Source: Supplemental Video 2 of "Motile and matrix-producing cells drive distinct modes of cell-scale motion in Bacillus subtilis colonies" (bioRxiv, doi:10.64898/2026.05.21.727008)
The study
The authors embed cell-sized beads in growing Bacillus subtilis colonies and track them as passive reporters of local, cell-scale motion. They compare soft (0.5%) and firmer (1.5%) agar, and wild type with mutants locked into a motile or a matrix-producing state.

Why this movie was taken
It is a short, fast recording of the wild-type condition on soft agar, where the colony grows as a swarm. The strain is wild type (NCIB3610 in the paper) on 0.5% agar MSgg medium. Bead suspension was put on the agar, then liquid culture was added. Single panel, phase contrast, no fluorescence: the caption says the 1 µm beads appear dark; the grey textured surroundings are the swarm. The printed clock runs from 0.000 to 5.130 s over 155 frames, about 0.033 s per frame (the methods give 0.02 s for fast imaging; the printed clock is used here). Scale bar 10 µm. The position of the field within the colony and the colony's age are not stated.

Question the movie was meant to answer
How do individual beads within a wild-type swarm move over a few seconds?

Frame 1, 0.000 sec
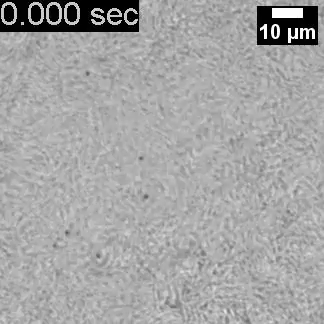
The system is a dense population of *Bacillus subtilis*, rod-shaped cells that in a swarm swim with rotating flagella through a thin fluid film on the agar. In other work, swarming cells secrete the surfactant surfactin, which helps the film spread (PMC4616241), and they move in short-lived rafts and swirls, with single cells running at about 30 µm/s (PMC7298715). Wild-type colonies can also contain matrix producers, which bind neighbours together; phase contrast cannot tell the two states apart here.

The 1 µm beads have no motor and are about as wide as a cell, so they move only when cells push them, flow carries them or heat jostles them. At this scale inertia is negligible, so a bead should follow local forces almost instantly. In plain water, diffusion alone would carry one roughly 1 to 1.5 µm in a second, a useful benchmark for active transport.

Cells already crowd the whole field, seen as a continuous cell-scale texture with no obvious bare agar. Short streaks point in different directions from patch to patch, suggesting at most local alignment. Six clear beads sit scattered among them, two only about 6 µm apart, so neighbours can be compared; a fainter dark spot may be a seventh. A single frame cannot yet show whether anything is moving.

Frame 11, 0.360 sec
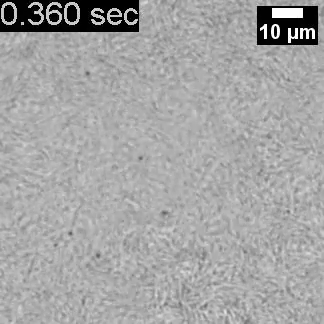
The swarm's cells are now clearly motile: their streak pattern rearranges within 0.36 s, and one bead among them is carried about 8 µm. Its motion is jerky. It moves about 2 µm, nearly stalls from 0.09 to 0.18 s, then travels at roughly 40 µm/s and changes direction sharply along the way. In water, diffusion would give under 1 µm in this time, so swimming cells, by pushing or through the flow they create, probably drive it. A stall probably marks the gap between one passing raft and the next.

One bead of the close pair shifts about 2.5 µm, then comes most of the way back, while its neighbour 6 µm away barely moves. Three other dark spots also stay put, moving less than even free diffusion predicts. They are probably beads stuck to the agar or held by matrix, though fixed specks are possible. The population therefore does not move as one sheet, and not every bead is coupled to the cells.

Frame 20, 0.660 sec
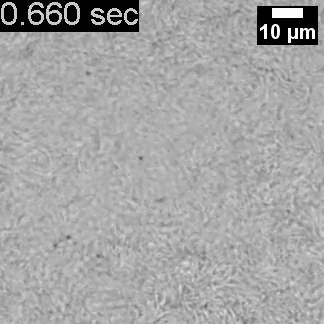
The swarm's cells keep driving the most mobile bead through short runs and pauses. From 0.36 to 0.48 s it moves at about 30 µm/s and turns sharply, then slows to under 10 µm/s until 0.54 s before apparently moving on. It ends about 4.5 µm from its start after a path of roughly 7 to 8 µm, although its last two positions are less certain because it smears. Quick turns like these suggest that cells heading in different directions replace one another around it within about 0.1 s.

The looser bead of the close pair jumps just over 1 µm between 0.48 and 0.54 s, too far for diffusion in that time, then stays nearly still. Its neighbour barely shifts, so the push is either very local or resisted by an anchored bead.

The three static spots still do not move. Parts of the streak texture persist too, perhaps stationary cells beneath a moving layer, although fixed background could look the same.

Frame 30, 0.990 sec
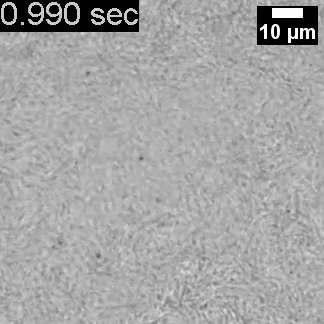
The swarm's cells carry the most mobile bead out and nearly back again. It covers roughly 3 to 4 µm at 35 to 45 µm/s until 0.75 s, turns, then returns at about 20 to 30 µm/s before slowing to around 10 µm/s. It ends under 1 µm from its start after a path of 7 to 8 µm, so the cells' fast pushes here largely cancel. Probably a small vortex, or opposing rafts passing one after another, drove the loop. The bead also fades by 0.99 s although it is moving slowly, perhaps because it shifts in depth or passes under cells.

One bead of the close pair drifts, then jumps about 2 µm toward its nearly stationary neighbour between 0.90 and 0.99 s, cutting their spacing from about 5 to 2.5 µm. A resisting neighbour or forcing on a scale of a few micrometres would both fit.

The three static spots still do not follow the moving cells, which strengthens the case that they are anchored or fixed.

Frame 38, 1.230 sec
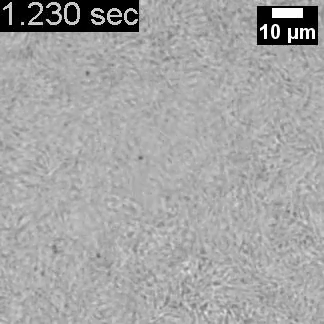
The swarm's cells now swing the looser bead of the close pair partway round its neighbour and then straight across it. It travels about 2 µm, an eighth of a turn around the neighbour, by 1.11 s, hardly moves until 1.14 s, then covers roughly another 2 µm by 1.20 s, about 30 to 35 µm/s and far beyond diffusion. At 1.20 s the two form one round spot, nearly as dark as both beads added together; at 1.23 s there are again two paler spots, just over 1 µm apart, with the second now on the neighbour's far side. Two solid beads cannot coincide in one plane, so they probably overlapped at different depths, implying that the film has room for more than one layer. The neighbour's place stays occupied to within about 0.3 µm throughout, so it is probably held, unless the two exchanged places as they met.

The most mobile bead drifts slowly and fades, and cannot be followed confidently after 1.08 s. Cells may have covered it or shifted it in depth; this is not evidence that it stopped.

The three static spots remain fixed while the surrounding cell texture keeps rearranging.

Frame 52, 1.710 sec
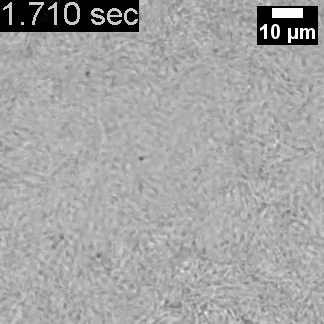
The swarm's cells now carry the looser bead of the close pair around its neighbour and off again, so the two did not stick together. From 1.32 to 1.65 s it is swept from one flank to the opposite side at about 20 µm/s, peaking near 40 µm/s from 1.47 to 1.53 s. It then slows to under 10 µm/s. The spacing grows from about 2 to 4 µm while the neighbour stays put, which strengthens the case for anchoring. A curved path like this probably reflects a small swirl, or successive cells pushing in different directions.

A dark spot absent at 1.32 s appears by 1.41 s, about 7 to 8 µm from one of the static spots. It hardly moves until 1.53 s while fading, then apparently drifts about 2 µm by 1.65 s. It may be the lost mobile bead or another one, rising into focus or uncovered as cells pass. Vertical exchange would fit a film more than one cell deep, but its identity is uncertain.

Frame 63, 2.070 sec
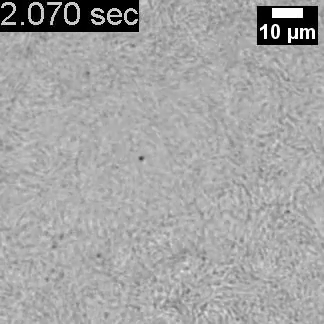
The swarm's cells sweep a bead onto an anchored one. The late-appearing bead is very faint after 1.65 s, but by 1.86 s a dark lobe sits against the static spot nearest to it. The lobe lies as a streak to one side at 1.89 to 1.92 s and swings beneath the spot by 1.95 to 1.98 s. It merges with the spot at 2.01 s, which then stays nearly twice as dark as before to 2.07 s. The static spot itself holds its place throughout. The late-appearing bead, carried partway round the fixed one and then over or under it, is the likeliest cause, although its route before 1.86 s is uncertain and a passing cell could make such a streak. Such changes weaken the earlier possibility that this spot is a camera speck and favour a bead anchored within the swarm or at the agar.

Both beads of the close pair stay within about 1 µm of their positions, roughly 4 µm apart, while the texture around them rearranges. The formerly looser bead, having travelled around its neighbour, is now nearly still, so mobility is not a permanent property of a bead. It may have met a lull, or become temporarily wedged or held by cells or matrix.

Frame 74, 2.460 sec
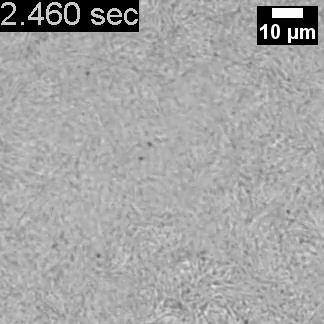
The swarm's cells now pull a mobile bead off an anchored one. The very dark spot holds until 2.16 s, then by 2.22 s becomes two paler spots about 2 µm apart, so the darkening noted earlier was most likely two beads overlapping, probably because the late-appearing bead was swept there. As the spot had looked like a single bead, they probably lay at different depths, again suggesting room for more than one layer, and they did not stick together.

The freed bead is swept around its neighbour, covering about 3 µm by 2.28 s (roughly 50 µm/s). It slows, turns and moves about 2 µm at 35 to 40 µm/s until 2.37 s, then drops below 10 µm/s, ending about 5 µm away. Such bursts far exceed diffusion and again suggest brief pushes by successive rafts, or a small swirl.

The anchored bead stays put beside this fast transport, as do the other static spots. The close pair fades but shows no clear displacement.

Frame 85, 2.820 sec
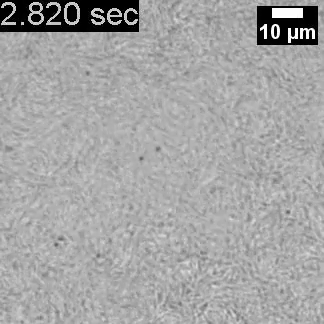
The swarm's cells set the freed bead moving again while the close pair, about 40 µm away, goes almost nowhere. The freed bead first drifts about 1 µm, little beyond diffusion, until 2.58 s. It then reverses, jumping just over 1 µm by 2.61 s (roughly 40 µm/s) before continuing more slowly. The net travel of about 3.5 µm in 0.24 s is well beyond diffusion. A passing raft probably struck the bead and then carried it along. The bead it was pulled off shifts by no more than about 0.3 µm, less than free diffusion predicts, while the spacing grows from about 4.5 to 6 µm, which further supports anchoring.

In the close pair, the looser bead stays within about 1 µm. Its neighbour shifts about 1 µm by 2.61 s and comes only part of the way back, so it has more play than the anchored beads and is probably held loosely, by a weak tether or by crowded cells. Both regain contrast and are distinct again, about 2.5 µm apart, by 2.76 s, so their fading was reversible, as passing cells or small depth changes would produce.

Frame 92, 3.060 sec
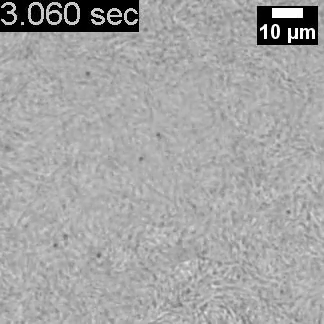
The swarm's cells sweep the freed bead away from its anchored neighbour in one sustained burst. It moves little until 2.85 s, then at about 40 µm/s until 2.97 s, turning on the way. It then slows to roughly 15 µm/s, ending about 4.5 µm from its start after a path of 6 to 7 µm. A passing raft or small swirl, lasting about 0.1 s, would explain both the speed and the turn; in another swarm of this strain on 0.5% agar, jets and vortices lasted about 0.2 s (PMC4598630). The anchored neighbour stays put while the spacing grows from about 6 to 9.5 µm.

The close pair's looser bead ends its lull. It holds nearly still until 2.91 s, then shifts by 2.97 s, for a net move of about 1.6 µm, mostly away from its loosely held neighbour. That exceeds diffusion, so it was not permanently stuck. The two mobile beads, about 45 µm apart, thus move at overlapping times but at quite different speeds, fitting local rather than field-wide forcing.

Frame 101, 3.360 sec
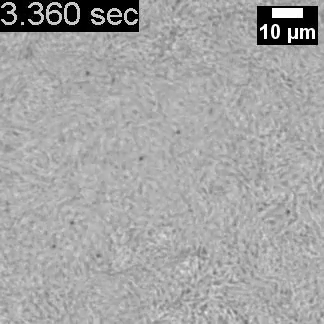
The swarm's cells drive two separate beads at once, on different schedules. The freed bead is carried about 6.5 µm farther from its anchored neighbour, and most of its path of about 8 µm runs one way, unlike the earlier loops. Its speed fluctuates: about 40 µm/s until 3.09 s, an average near 15 µm/s until 3.30 s with pauses, then about 3 µm in a burst near 50 µm/s by 3.36 s. Successive rafts heading the same way, or a longer-lived stream, would explain this.

The close pair's looser bead holds until 3.09 s, then travels nearly 5 µm by 3.21 s, averaging about 40 µm/s and blurring on the way, and stalls within about 1 µm. After a lull of more than a second, this burst shows it is freely mobile again. The two mobile beads are about 45 µm apart, so their unmatched timing supports local forcing.

The looser bead's neighbour shifts only about 0.5 µm, within diffusion; the anchored beads stay put.

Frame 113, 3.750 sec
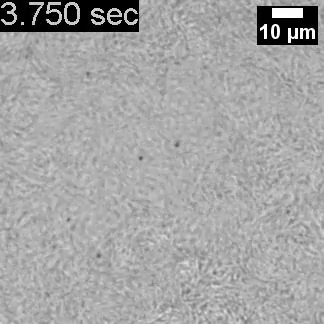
The swarm's cells drive the freed bead in a short burst, then let it sit. Up to 3.42 s it shifts about 1 µm, then goes about 3.5 µm by 3.48 s (roughly 60 µm/s), paling as it goes. It slows to about 20 µm/s by 3.54 s and then stays within about 1 µm to 3.75 s. The burst cuts its distance from its still anchored neighbour from about 16 to 13 µm, so the earlier outward stream did not persist. A passing raft followed by a lull would fit.

The close pair's looser bead, about 45 µm away, jitters, with one hop of about 1.5 µm between 3.48 and 3.54 s. That hop is too far for diffusion and runs roughly opposite to the way the freed bead is still travelling, so one field-wide flow cannot explain both.

The looser bead's loosely held neighbour fades and returns at 3.60 s in the same place, then fades again, probably as cells pass over a held bead or focus shifts slightly.

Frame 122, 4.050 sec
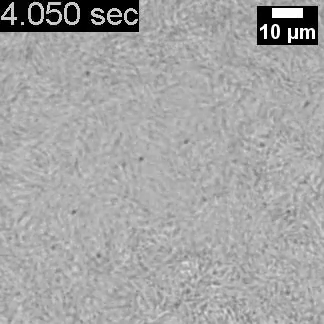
The swarm's cells leave the freed bead in its lull, then push it again. The bead stays within about 0.5 µm until 3.87 s, then gains speed: just over 1 µm by 3.96 s, roughly 20 µm/s to 4.02 s and about 50 µm/s to 4.05 s. Short, partly aligned streaks show up beside it by 4.02 s, as it briefly pales. A raft passing over or alongside it would explain both, though a small focus shift could also sharpen the streaks. Its anchored neighbour stays put while the spacing grows from about 12.5 to 15.5 µm.

The close pair's looser bead drifts about 1.5 µm by 3.87 s, is carried back as far by 3.96 s, fades, then moves off in a new direction and ends about 3 µm from its start by 4.05 s. Both mobile beads end up displaced in broadly similar directions, but the looser bead's reversal has no match in the freed bead, which again favours local forcing. The looser bead's neighbour shifts by less than 0.5 µm.

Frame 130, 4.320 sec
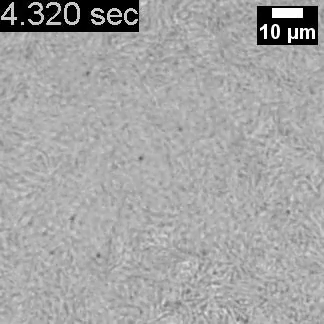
The swarm's cells now dislodge the close pair's loosely held neighbour. Having stayed within about 1 µm of its place for over 4 s, this bead jumps about 1.5 µm between 4.20 and 4.26 s (roughly 25 µm/s, far beyond diffusion) and is still away from its old place at 4.32 s. Moving cells probably broke a weak tether or cleared whatever caged it.

The two mobile beads follow diverging paths at different times. The freed bead loses its fast push at once, shifting only about 0.5 µm by 4.08 s. It then turns and travels at roughly 30 µm/s until about 4.29 s, and stalls by 4.32 s. This longer, steadier ride probably reflects a stream or several rafts moving the same way. Because it runs mostly sideways relative to its anchored neighbour, their spacing barely changes (about 16 µm) despite a net move of about 4.5 µm.

The close pair's looser bead stays within about 1 µm until 4.20 s, then moves about 1.5 µm by 4.29 s and nearly another 1 µm by 4.32 s. It keeps going as the freed bead stalls, so one shared flow across about 45 µm cannot explain both. It and the dislodged neighbour, about 12 µm apart, do set off together, so some pushes may reach that far. The anchored beads again stay put.

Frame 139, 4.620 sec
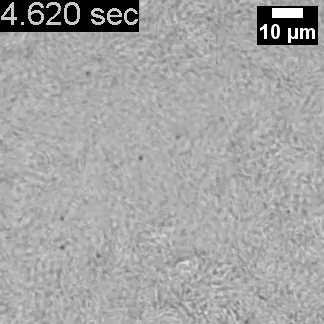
The swarm's cells now push the close pair's two beads, only about 9 to 13 µm apart, in opposite directions, the tightest evidence so far for local forcing. The looser bead travels a winding 7 to 8 µm at roughly 15 to 30 µm/s but ends only about 3 µm away. Meanwhile the dislodged neighbour, pale at first, moves about 2 µm between 4.35 and 4.41 s (roughly 35 µm/s), just as the looser bead heads the other way. It passes back near its old place by 4.50 s without being held there, then darkens and moves on, ending about 3.5 µm from where it began the interval, well beyond diffusion. Nothing bead-like remains at its old place, so its release was real. A swirl between the two, or rafts sliding past each other, would produce such opposed motion.

The bead freed from the mid-field anchored bead jumps by 4.35 s, pales and becomes hard to trace among the cells, then reappears, moving at about 45 to 50 µm/s between 4.56 and 4.62 s. Its neighbour and the other anchored beads again stay put.

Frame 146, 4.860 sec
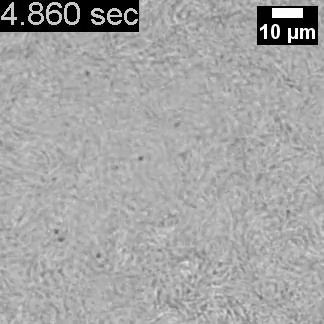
The swarm's cells carry the mid-field freed bead through a half-loop. It leaves at about 45 µm/s until 4.68 s, curves round and heads back at a fluctuating 30 to 60 µm/s until 4.77 s, then slows to about 15 µm/s. Its path of about 8 µm gives a net move of 4 µm. Because it keeps turning in one sense, a swirl a few micrometres wide now fits better than unrelated pushes, though rafts arriving in sequence could do the same. Its anchored neighbour stays put.

The close pair's two beads, about 50 µm away and both now mobile, are driven toward each other, closing from about 9.5 to 3 µm. The one that was dislodged moves about 2.5 µm, mostly after 4.68 s, fading at times. The looser one covers nearly 5 µm, roughly half of it in a burst of about 40 µm/s after 4.80 s, while the other hardly moves. Forcing therefore differs between beads only 3 to 5 µm apart, unless the slower bead is temporarily held again.

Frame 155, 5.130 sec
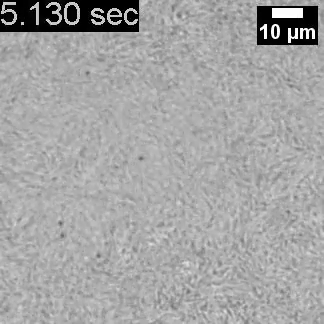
The swarm's cells bring the close pair's two beads almost together and then pull them apart, so close approach again does not make beads stick. Both stay nearly still until 4.89 s, then close from about 3 to 2 µm by 4.95 s, and the line between them rotates by 5.01 s. The looser one then hops roughly 2.5 µm between 5.04 and 5.07 s while the other shifts only about 0.4 µm, leaving them about 4 µm apart at the end. That is far beyond diffusion. A sharp velocity difference over a few micrometres, as at the edge of a raft or small swirl, would explain it.

About 50 µm away, cells carry the mid-field freed bead about 3.5 µm at 30 to 40 µm/s, turning, until 4.95 s. It pales and is then lost, probably hidden or moved in depth.

The anchored beads hold their positions to the end, within about 0.3 µm over the whole recording, so this swarm's transport remains local, brief and unequal between beads.

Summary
*B. subtilis* cells crowd the field and swim; by pushing or stirring the fluid, they transport motorless beads much faster than diffusion. The moving part of the cell texture loses about half its correlation within 0.07 s, although nearly half of the texture's contrast stays fixed.

Three beads were followed in motion. One made runs of up to about 40 µm/s from 0 to 1 s, with pauses, sharp turns and one loop nearly back to its start, then faded near 1.08 s. It is probably the bead that reappeared by 1.41 s, was swept onto an anchored bead at 2.01 s and pulled off at 2.22 s. That freed bead travelled outward, reaching 15.5 µm from the anchored bead by 4.05 s, and was lost near 5 s. The second, the looser bead of a close pair, crossed and circled its neighbour from 1.1 to 1.7 s, lay nearly still until 2.9 s, then moved again. The third, that neighbour, was confined to within about 1 µm until it was dislodged at 4.26 s.

Three other beads, probably anchored, stayed within about 0.3 µm throughout, as did a fainter spot.

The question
The movie answers this partly: clearly for the kind of motion, but not for population statistics or cause. Mobile beads move intermittently. Bursts of 20 to 60 µm/s last roughly 0.05 to 0.2 s, separated by lulls and abrupt turns, so paths often double back (0.66 to 0.99 s, 4.62 to 4.86 s), though some runs persist (3.06 to 3.36 s). Beads near one another can differ or move oppositely (4.35 to 4.41 s, 5.04 to 5.07 s), favouring local forcing. Three beads barely move. Only three mobile beads were followed, with a gap and uncertain identity for one. Rafts and swirls are inferred from bead motion and texture; in another swarm of this strain on 0.5% agar, jets and vortices lasted about 0.2 s (PMC4598630), similar to these bursts.

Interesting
1. A held bead can come loose. The close pair's neighbour wandered by only about 0.75 µm over 1 to 3 s, where free diffusion in water would give 1.4 to 2.5 µm, then jumped 1.5 µm between 4.20 and 4.26 s and left its site empty. Cells may have broken a weak tether or opened a cage of neighbours. Confidence is high for the release, low for what held it. Matrix is not required for fixed beads: several also stay put in the companion Δ*sinI* movie, and SinI normally relieves repression of the biofilm genes (PMC3163267). Test: longer tracks and beads with different coatings, in wild type and matrix-deficient mutants.

2. Beads pass over one another. Two pairs merged into one darker spot and then separated (1.20 s, and 2.01 to 2.22 s), and others faded and returned. The swarm is probably more than one layer deep, with vertical mixing; comparable swarms were 3 to 4 µm thick (PMC4598630). Confidence is moderate. Test: three-dimensional tracking of fluorescent beads, with film thickness measured.

3. Motion differs over 2 to 6 µm. Rafts may shear past each other, or beads may ride at different depths or be temporarily held. Confidence is high for the difference, low for the cause. Test: track sparsely labelled cells and beads together, and compare immotile cells.

